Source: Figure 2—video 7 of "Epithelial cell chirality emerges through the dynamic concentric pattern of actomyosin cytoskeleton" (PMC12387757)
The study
The authors culture singly isolated human Caco-2 cells (a colorectal carcinoma epithelial line) on collagen-coated glass, film the nucleus, cytoplasm and cytoskeleton, and use inhibitors and siRNA to test which cytoskeletal components matter for any handed behaviour.

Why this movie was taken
It is part of a set testing formins, regulators of actin polymerization. The cell was treated with siRNA against the formin DAAM1; knockdown effects were examined at 5 days. Left: differential interference contrast (DIC). Right: Lifeact-RFP (red), which labels F-actin, shown as a maximum projection of 7 confocal slices 0.5 µm apart. The line with round ends (red on the left, yellow on the right) is a tracking overlay, not a cell structure; its ends mark two tracked landmarks of the nucleus (nucleoli, according to the methods). One image every 15 min; the printed clock runs from 0 to 285 min. Scale bar 20 µm. Viewed from the dorsal (upper) side.

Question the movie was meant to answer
How do the nucleus and the actin organization behave over time in a cell depleted of DAAM1?

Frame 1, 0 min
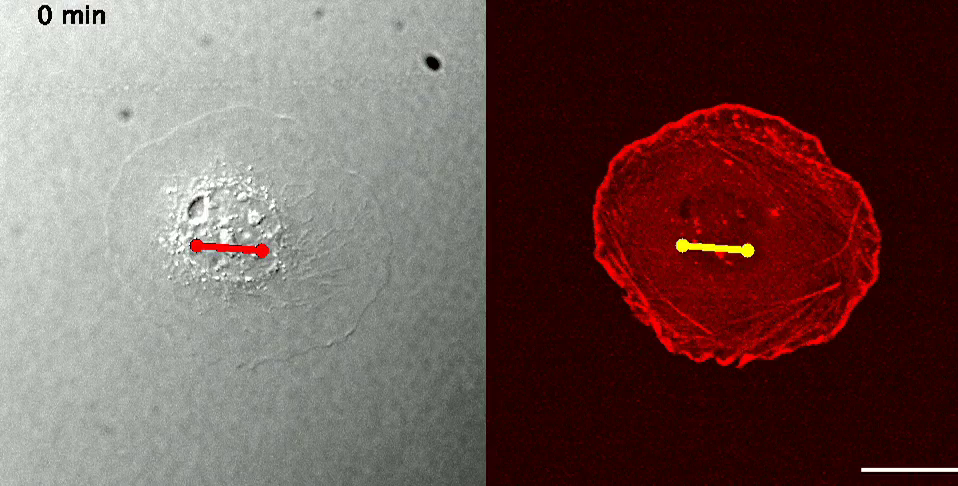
A single Caco-2 cell, with no neighbours to build junctions with, has spread on collagen into a thin, roughly round disc about 60 µm wide. Its thick centre holds the nucleus, surrounded by granules and vesicles; the lamella around it is nearly smooth in DIC apart from fine ridges on one flank. In spread cells generally, actin polymerizes at the edge, and myosin II pulls on filaments and bundles anchored at adhesions, driving inward flow. If that network carries a handed bias, for example because formins twist filaments as they elongate them, it could apply torque to the cytoplasm and turn the nucleus. DAAM1 is one such formin, so its depletion tests whether it is needed for turning or for the actin pattern, or whether other formins suffice.

Despite the siRNA, the cell still assembles plenty of F-actin. Lifeact marks a continuous cortical rim, folded into ruffles on one side, and straight bundles in the outer lamella, many running obliquely or along the edge rather than toward the nucleus. The central region has few distinct fibres, only puncta, perhaps dorsal protrusions or vesicle-associated actin. The two nucleoli set the starting nuclear orientation; one frame cannot reveal rotation, nor how complete the knockdown is.

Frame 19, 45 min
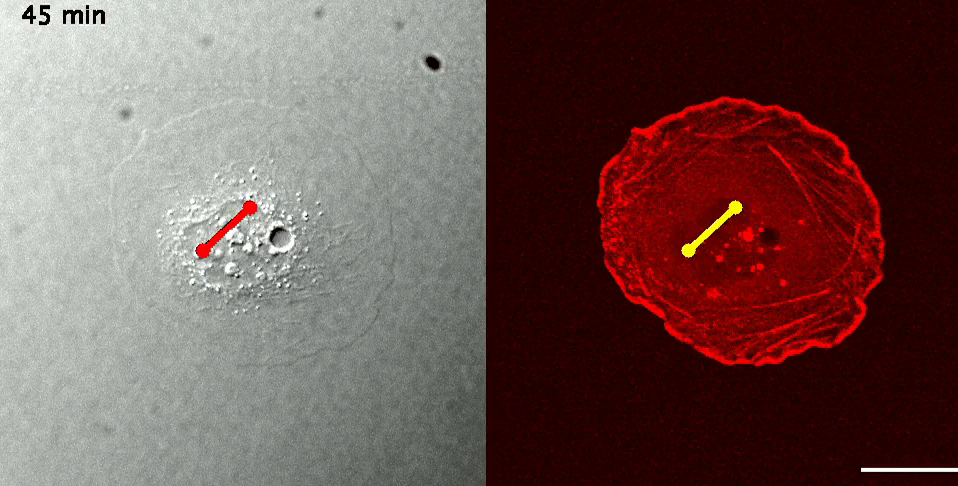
The nucleus and the cytoplasm around it are turning clockwise, seen from the dorsal side, inside a cell that is not itself spinning. The nucleolar axis swings about 130° in 45 min, at a steady pace near 3° per minute. A large vacuole beside the nucleus, which appears as a dark void in Lifeact, travels the same way around the centre, as do several actin puncta, so the motion includes cytoplasm and is not a tracking error.

The outer bundles do not share this turn: those along one flank keep nearly the same orientation while others shift or steepen modestly, and the rim ruffles locally without much change in outline. Adhesions probably hold the periphery, while a myosin-driven actin network, too fine to resolve here, applies torque further in. The puncta's co-rotation fits vesicle-associated actin, but dorsal protrusions on a moving cortex would look similar.

DAAM1 depletion has therefore not stopped rotation in this cell; other formins may suffice, or residual DAAM1 may remain.

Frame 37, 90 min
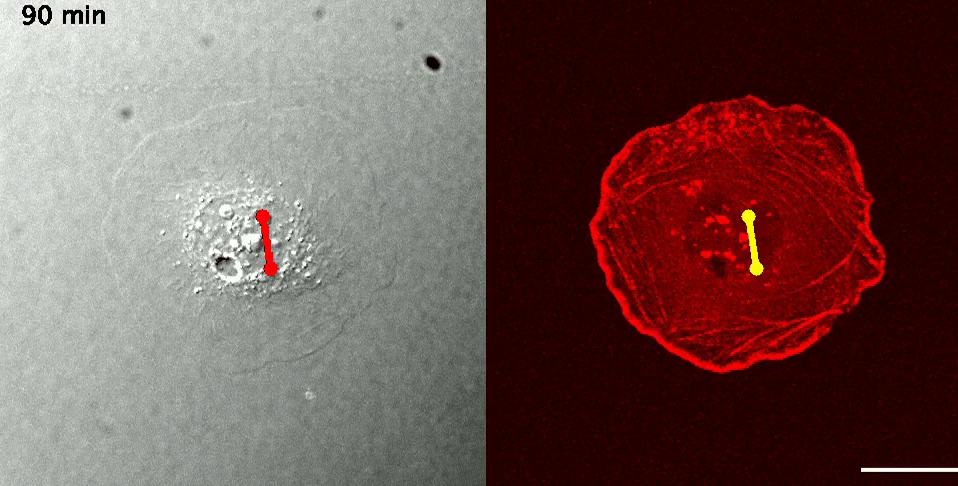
The nucleus and surrounding cytoplasm keep turning clockwise as one coupled mass. The nucleolar axis swings about another 125°, averaging just under 3° per minute, and the vacuole sweeps a similar angle around the centre. The steps are uneven: both the nucleolar axis and the vacuole move fastest between 60 and 75 min, at roughly 4–5° per minute, and slower before and after. Because a cytoplasmic vacuole and the nucleoli speed up together, the whole core probably surged, rather than the nucleus merely tilting.

Part of the actin periphery also rearranges. The zone rich in actin puncta shifts clockwise from one flank by roughly a quarter turn, leaving edge-parallel bundles where it had been. Dragged dorsal protrusions or a travelling zone of new assembly could both do this. An inner bundle also steepens clockwise and then fades, so the periphery is not simply static. The overall oblique bundle pattern persists, probably through continual remodelling around adhesions, so sustained rotation here coexists with DAAM1 siRNA treatment.

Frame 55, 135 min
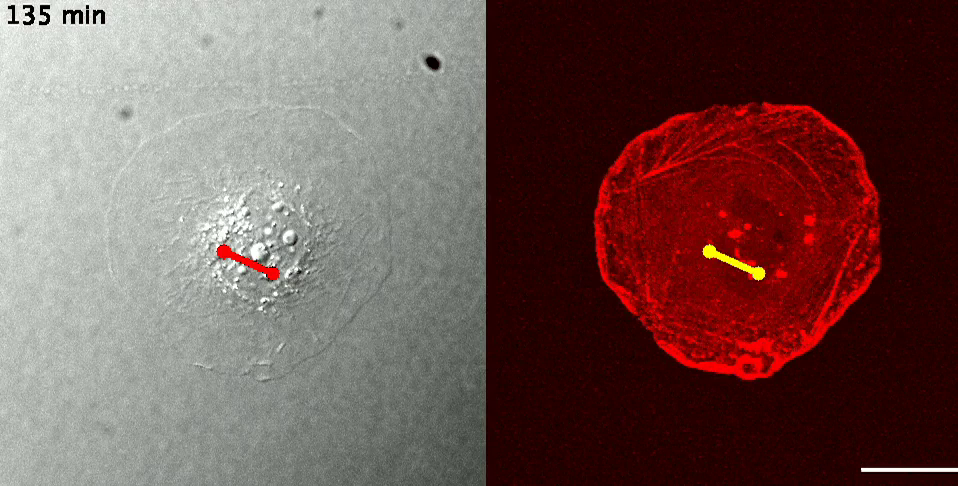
The nucleus and perinuclear cytoplasm keep turning clockwise together, and shortly after 120 min the nucleus completes its first full turn since 0 min, so this is persistent rotation rather than an oscillation. The nucleolar axis swings about 120° more, though its rate eases from roughly 3.2 to 2.3° per minute. Tilt or uneven drag could explain that modest decline, so it does not show that the drive is failing. An actin-rich cluster outside the nucleus orbits through a similar angle, again pointing to shared cytoplasmic motion. The large vacuole follows until 120 min, then can no longer be identified.

The peripheral actin remodels rather than turning as a unit. Long bundles along one margin disappear, while on the opposite side bundles fan from a shared peripheral site, probably an adhesion, and others bow into arcs around the centre. Such arcs could carry myosin tension, but myosin is not labelled. Protruding and indented margins also smooth out as the edge locally retracts and advances.

Puncta appear on separate flanks, including behind the earlier zone, and later concentrate beside a ring-like ruffle. This favours local assembly and weakens my earlier idea of a single zone travelling clockwise.

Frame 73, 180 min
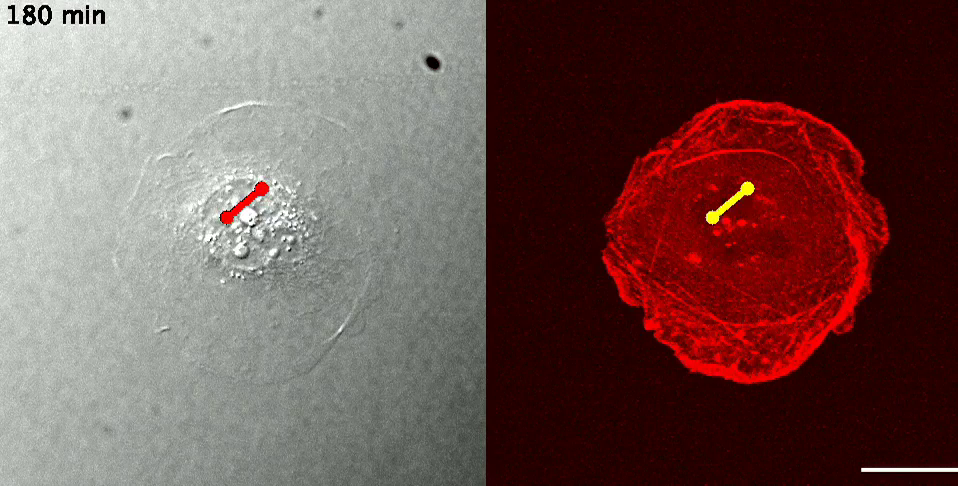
The nucleus and perinuclear cytoplasm continue clockwise together. The nucleolar axis swings about 115° at a fairly even 2.4–2.9° per minute, so the slowing seen earlier does not deepen; the total since 0 min is now nearly 1.4 turns. A large round body and an outlying actin cluster sweep round in the same direction through broadly similar angles. In DIC this body is raised where the lost vacuole was sunken, so it is denser than its surroundings, and it sits within the smooth nuclear region: it is probably a nucleolus rather than a vacuole. The two tracked nucleoli also come closer together between 135 and 150 min, from about 14 to 12 µm, so the nucleus probably tilts or changes shape as it turns.

Around this turning core, the actin reorganizes into a nearly closed, polygonal set of edge-parallel bundles. The fan consolidates into one bundle that bows into an arc, and another arc becomes clear on the opposite side. One flank bundle tilts clockwise only about 20°, implying slip between the core and this frame. The bundles probably carry myosin tension between adhesions, but whether they drive the turning or merely surround it is unresolved.

Outside them, the margin breaks into ruffling lobes, then partly smooths, while the dense actin near the former ring-like ruffle disperses into a punctate mesh. Rotation continues through this edge remodelling, so it does not depend on a stable outline.

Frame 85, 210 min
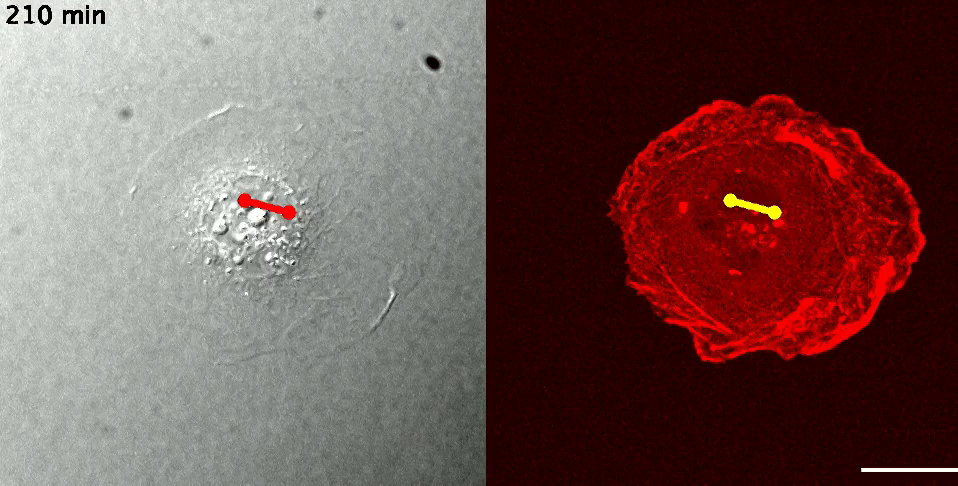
The nucleus and perinuclear cytoplasm keep turning clockwise, but more slowly. The nucleolar axis swings about 55° in 30 min, near 1.8° per minute against about 2.6 over the preceding 45 min, and an outlying actin cluster orbits through a similar angle. Because the two agree, nuclear tilt alone cannot explain the slowing, although the second step is slightly faster than the first.

The slowdown coincides with strong edge remodelling. New lamella advances several micrometres beyond the thick bundle on one flank, leaving it as an inner band, which then breaks into two dense segments separated by punctate mesh. Another margin retracts, and a third draws in along taut bundles before ruffling lamella refills it. Meanwhile the arc above the nucleus fades, and the core sits within a rounder, less polygonal boundary. Probably Arp2/3-driven protrusion and changing adhesions redistribute tension, reducing torque or increasing drag, but this timing is only correlative.

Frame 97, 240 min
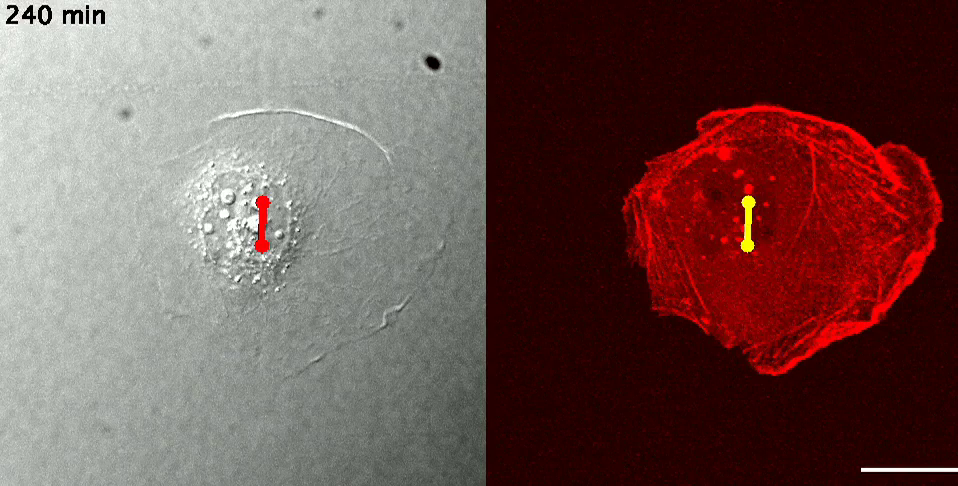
The nucleus and perinuclear cytoplasm keep turning clockwise. The nucleolar axis swings about 75° in 30 min, from roughly 2.3 to 2.8° per minute, so it regains speed. The round bodies of the neighbouring nuclear region, probably nucleoli, turn only about 60°, near 2° per minute and no faster than over the preceding 30 min. The parts of the core are therefore not turning as one rigid disc, and the gain in speed may belong to one part of the nucleus, through tilt or deformation, rather than to the drive. The slowdown has at least not deepened.

The actin periphery first compacts: the ruffles smooth and the dense segments on the advancing flank largely give way to a firm rim. The cell then becomes angular and lopsided. Lamella spreads as a lobe on one side, while the opposite margin draws in, leaving concave edges, probably strung between adhesions, and an off-centre core. Long oblique bundles and a curved fibre beside the nucleus now cross the widened lamella, so the near-closed polygonal frame is not needed for turning.

Because rotation does not slow further during this strong remodelling, my suggestion that Arp2/3-driven protrusion slows it is weakened. Substantial F-actin bundling also persists despite DAAM1 siRNA, perhaps supported by other formins or residual DAAM1.

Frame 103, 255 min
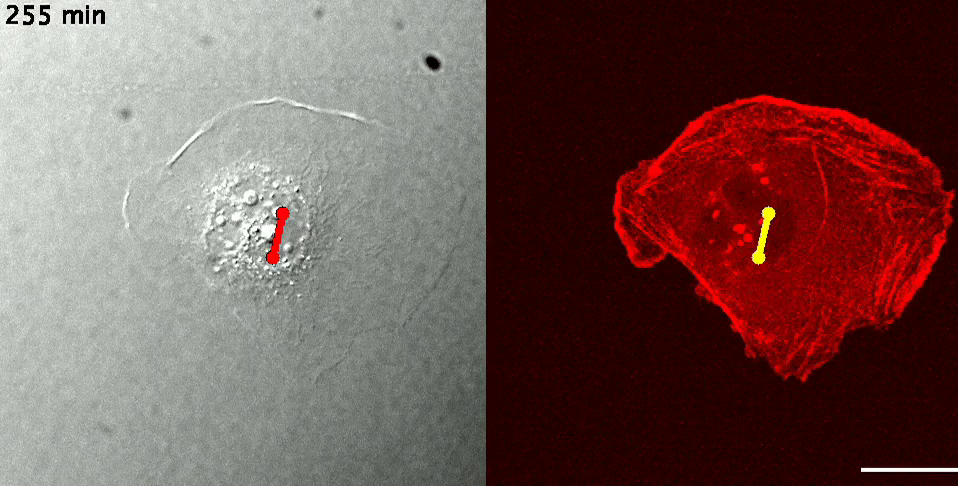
The core turns more slowly, still clockwise, and its parts turn unequally. The nucleolar axis advances only about 11° in 15 min, near 0.7° per minute and its slowest step so far, but the round bodies in the nucleus turn about 18° together, near 1.2° per minute. The apparent stall of the axis is therefore partly nuclear tilt or deformation, and the rotation itself slows rather than stops. The nucleus supports this: it shows separate smooth, Lifeact-poor compartments, so it is probably lobed, or the cell has more than one nucleus, and such compartments could shift against each other.

The nucleus and its vesicles also shift together by about 2–4 µm into the wide lamella. They move away from the flank that has retracted onto one long, straight edge bundle, where ragged actin remnants remain outside. This bundle is probably under myosin tension between adhesions and may push or pull the core across. Elsewhere, one shoulder of the cell fills out with new lamella, a small ruffling lobe appears at one corner, and the opposite margin becomes notched.

The curved fibre beside the nucleus barely moves as the core approaches it, so it is probably anchored independently. Whether asymmetric tension causes the slowing or merely accompanies it remains open.

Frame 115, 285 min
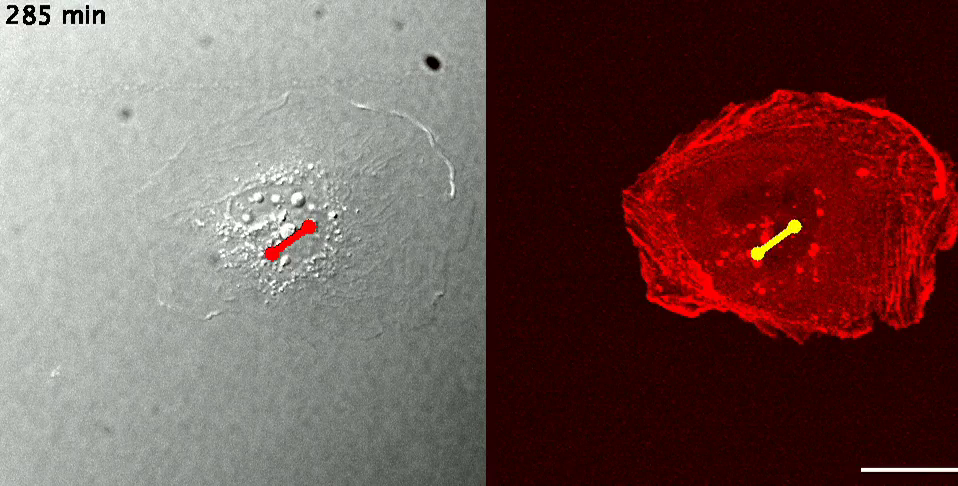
The nucleus and perinuclear cytoplasm keep turning clockwise without regaining their early speed. The nucleolar axis swings about 26°, then 15°, and the round bodies of the nucleus about 25°, then 20°, so the core averages roughly 1.4–1.5° per minute, about half its early rate. The drive therefore weakens, or meets more drag, but keeps its direction. The DIC image now shows smooth nuclear compartments most clearly: one holds several round bodies, probably nucleoli, and another lies beside the tracked axis, so the nucleus is lobed or multiple. The core also shifts another 3–6 µm away from the formerly retracted flank.

That flank refills: ruffling lamella spreads outside the straight edge bundle, then becomes a mesh with bundles converging on a dense focus, probably an adhesion cluster. At the other end, long parallel bundles stack up behind the margin, and the pointed margin between the ends withdraws about 8 µm, leaving the cell elongated. The core's continued drift despite the refilling weakens my idea that one taut bundle displaced it. The curved fibre straightens, then fades, so it was transient.

Over 285 min the nucleus completes nearly two clockwise turns amid constantly rebuilt actin. DAAM1 siRNA abolishes neither here, but without a measured knockdown and more cells, a quantitative contribution remains possible.

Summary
This spread, isolated Caco-2 cell turns its nucleus and surrounding cytoplasm clockwise from the dorsal side, within an actin periphery that does not turn as a unit. Nucleoli, a vacuole and central actin puncta move together. The turn runs near 2.5–3° per minute from 0 to 180 min, with a brief surge at 60–75 min, then falls to about 2° per minute at 180–240 min and roughly 1.2–1.6° per minute at 240–285 min. The total is about 680°, nearly two turns, with no reversal. The nucleolar axis alone speeds up before 240 min and almost stops at 240–255 min; other nuclear bodies turn more evenly, so part of that swing is probably tilt or deformation of a nucleus that looks lobed or multiple.

Meanwhile, peripheral F-actin is continually rebuilt: oblique bundles at 0–90 min give way to a nearly closed polygonal frame and arcs by 180 min. By 240 min the cell is angular and lopsided; by 285 min it is elongated, with its core displaced and dense bundles at both ends. Probably a fine, myosin-driven network with a handed bias supplies the torque while adhesions restrain the edge; neither myosin nor adhesions are labelled.

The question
The movie answers this partly. Descriptively it is clear: in this DAAM1 siRNA-treated cell the nucleus rotates persistently clockwise, as the nucleolar axis and orbiting vacuole show from 0 to 90 min and the axis continues to show through 180 and 240 min. F-actin still forms a rim, ruffles, bundles and arcs, best seen at 90 and 180 min, then becomes asymmetric at 240–285 min. DAAM1 depletion therefore abolished neither rotation nor bundling here. The study's example of a cell without inhibitor or siRNA also turns clockwise, at about 1.4° per minute, so this treated cell, averaging 2.4, shows no sign of slowing. With one cell of each and no measured knockdown, an effect on speed or actin order cannot be judged. Other formins or residual DAAM1 could suffice.

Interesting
1. Rotation is slowest once the cell is lopsided and elongated (240–285 min). A roughly symmetric actin network may sum torque better, or the displaced core may meet more drag. Confidence is low: the example cell without inhibitor or siRNA becomes half-moon shaped with an off-centre nucleus at 195–240 min and keeps nearly its usual pace. Confining cells on round versus elongated micropatterns would test this.

2. The core slips past actin bundles: between 135 and 180 min it turns about 115° while a flank bundle tilts only about 20°. The visible bundles may be bystanders or supports, with torque arising in a finer cortex. Confidence in slip is high, in its cause low. Faster imaging of dorsal and ventral actin separately, with laser cutting of bundles, would help.

3. The turning core is not one smooth disc. Separate Lifeact-poor compartments hold dense round bodies, probably nucleoli, whereas the example cells without siRNA and with DIAPH2 siRNA each show a single compact nucleus. A lobed nucleus or several nuclei could explain it, and whether DAAM1 loss contributes is unknown. Confidence in the compartments is fairly high, in their nature low. A DNA or lamin marker across many cells would decide. The one true vacuole, seen until 120 min, could be a macropinosome or a vacuolar apical compartment, known from MDCK cells deprived of calcium and so of junctions (PMC13547361); dextran uptake and apical markers would distinguish these.

